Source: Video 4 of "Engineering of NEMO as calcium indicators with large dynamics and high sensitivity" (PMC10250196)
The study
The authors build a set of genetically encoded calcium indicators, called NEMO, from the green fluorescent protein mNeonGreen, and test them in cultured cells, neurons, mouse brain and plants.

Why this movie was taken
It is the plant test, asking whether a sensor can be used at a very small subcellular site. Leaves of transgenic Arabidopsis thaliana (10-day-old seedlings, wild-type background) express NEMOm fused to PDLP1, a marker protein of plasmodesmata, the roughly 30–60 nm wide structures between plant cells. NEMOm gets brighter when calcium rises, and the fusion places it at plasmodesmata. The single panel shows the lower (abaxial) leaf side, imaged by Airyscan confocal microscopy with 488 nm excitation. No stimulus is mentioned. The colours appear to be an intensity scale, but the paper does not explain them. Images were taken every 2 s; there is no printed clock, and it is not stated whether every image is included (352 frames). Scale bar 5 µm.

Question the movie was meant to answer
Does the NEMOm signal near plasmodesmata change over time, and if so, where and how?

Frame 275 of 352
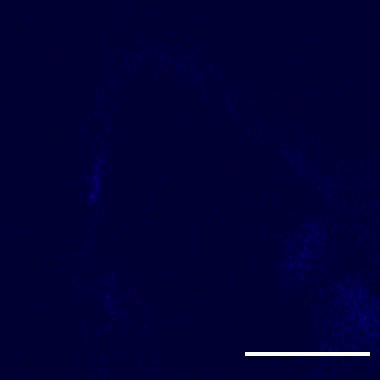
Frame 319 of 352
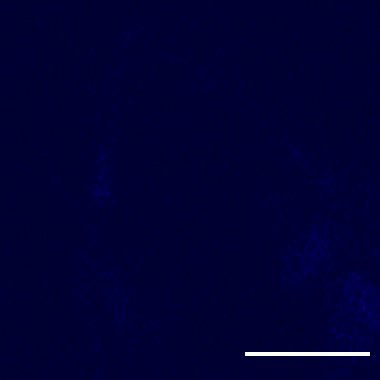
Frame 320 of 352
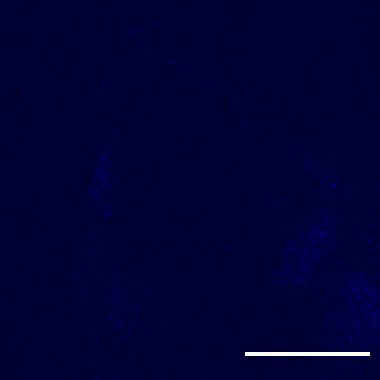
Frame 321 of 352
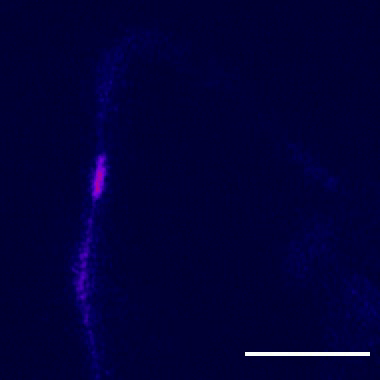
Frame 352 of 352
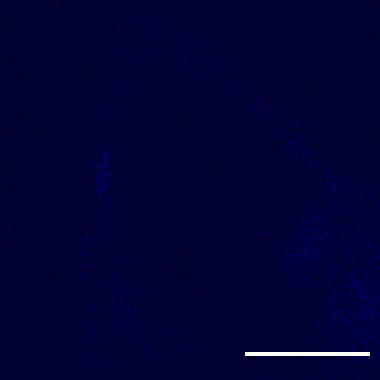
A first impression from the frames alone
The lone-wall surge seems confined to part of one cell, not just to one cell. Frames: the border runs from the lone cluster, round the curved end, to the paired clusters without a visible branch (clear at frames 10 and 117). The same two cells therefore probably face each other along its whole length. Yet at frame 321 the lone cluster and the membrane along its wall light up, the signal weakens toward the curved end, and the paired clusters, about 8 µm away in a straight line, stay faint. At 322 the lone cluster reaches its highest level in the movie. Frame 36 shows a similar one-sided surge. Inference: whichever cell responds, its far stretch of edge does not, so calcium is probably a local domain held by limited diffusion in the thin layer of cytoplasm around the vacuole and by fast removal. My notes read these events mainly as one cell versus another; the unbranched border makes a subcellular domain more likely. A junction hidden above or below the optical plane is the main weakness. The two wall stretches lie at similar image heights, so line-by-line scanning cannot explain the left-right difference.

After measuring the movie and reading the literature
Leaf-cell calcium surge stops partway along an edge
In one of 18 flare-ups at one plasmodesmata cluster in an unstimulated Arabidopsis leaf, a calcium-sensor surge lit the outer side of one wall for about 10 seconds and faded out at the bend, while plasmodesmata farther along the same border stayed essentially dark; whether this is part of one cell or a second, hidden neighbour cannot be decided.

What would settle the question, a z-stack or membrane marker, is absent, so the cell identity behind this surge stays untested.

What is seen is one event. From frame 320 to 322 the lone cluster rises from 11 to 124 on the recovered scale while the paired clusters stay at 9-11 (6). The wall below brightens strongly, the wall above less, the bend weakly, and the arch, pair and lower-right wall little or not at all (15); with a different baseline the pair reaches 3.3 sd, about 2% of the lone rise (38). The edge at the bend is steep, about 1.4 um per e-fold, and does not advance over about 6 s (28). The pair had not failed: it responded later (28). Scan timing cannot act, because both sides share rows for five frames.

This is uncommon. Of 18 events at the lone cluster, 5 left the pair near noise, and of 14 lasting two or more frames, only 2 did (38). Frame 36 begins the same way, but the pair follows one to two frames later (15, 38).

The wall side can be measured. Frames 10-18 mark the enclosed cell: they light the lower-right wall but not the outer branch (15). Relative to that ridge, 321-323 lies 0.20-0.24 um outward, and frame 36 agrees (38). A third left-sided event, 304-306, does not: above the lone cluster it lies inward (38). So the outer-neighbour assignment holds for 2 of 3 tested events and is not a rule.

Is the left outer neighbour the same cell as the one facing the pair? For: no in-plane branch leaves the left border or bend (19), and the stretch above the lone cluster has the same outward offset in 2 of 3 right-branch events as in 321-323 (38). Against: the third event does not, none of the three gives a strong outer signal on the lower-left wall (38), three fixed footprints describe most variance (25), and the static edge is steeper than free diffusion with a 2-3 s decay would give (inference). I rate a subcellular domain and a hidden second neighbour equally, about 40% each. The reader's mechanism, limited diffusion with fast removal, is untested and strained by the edge.

The source paper reports oscillations and one trace without spatial analysis (4, 5, 32); its Supplementary Information does not mention the plant work (39). The nearest paper opened describes local calcium flickers in pollen tubes (37). What is left as new is one event along one leaf-cell border.

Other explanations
1. Two outer neighbours with a junction out of the plane or slanted, membranes stacked within the section: about 40%, as likely as the best reading. For: complementary footprints (15, 38), steep fixed edge (28), outside haze switching near path 300 (19). Against: no in-plane branch (19); shared outer offset over 3 um in 2 of 3 right-branch events (38).
2. Enclosed-cell domain for the 321 event (one option left open by the first reader): about 5%. Against: outward displacement on both stretches (38), lower-right wall silent (15). But 304-306 is inward above the lone cluster with the arch silent (38), so one-sided signals may also occur in the enclosed cell; one weak event, not resolved.
3. Scan timing: excluded for 321-325 (same rows, five frames); likely for some one-frame events (frame 100 has a row-aligned step at row 336, 28; 284 fades down the rows, 34).
4. Drift, focus, bleaching or display: about 5%; pair responds later, drift is smooth (6, 28).
5. pH or other calcium-independent change, or cytoplasm thickness: about 10% with unlisted causes; not testable here.

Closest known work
Nearest opened: PMC8718611 (passages, 37): local brief calcium 'flickers' in pollen tubes, 50% durations as short as 0.5 s, not necessarily at the same place. Same: spontaneous local calcium rises within a plant cell. Differs: pollen tube, cytosolic sensor, no wall face or plasmodesmata. Left as new: one event, on one face of a leaf-cell border, reaching one plasmodesmata cluster and not another.
PMC10250196 (source, passages, 4, 7): same recording; oscillations only.
PMC12187931 (passages, 36): wound calcium waves between root cells; laser-triggered, intercellular.
PMC7503278 (passages, 30): cell-type GCaMP3 in roots; no domain along one wall in passages read.
PMC10551778 (passages, 35): NEMO commentary; no spatial detail on plants.
Ten title-and-abstract searches found no closer report; a full-text match could be missed.

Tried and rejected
Fixed-footprint factorisation (25): three components explain 97% of variance, which fits a few fixed cell footprints and so counts somewhat against variable domains; wall-only normalised data need more (84% at three, 91% at six), but one-frame events and scan timing contribute. Undecided.
Variable extent of one-frame events (83, 100, 196, 302, 349): dropped as proof because of the row-aligned edge in frame 100 (28).
Two-ridge fit (34): splits even frames 10-18 between both sides, so its amplitudes are not used; replaced by bootstrapped peak offsets (38). The bootstrap output was cut off after part of the bend row, so arch offsets are not reported from it.
Pair motion track (6) was unreliable; drift taken from the lone cluster. The movie was not matched to the published trace.

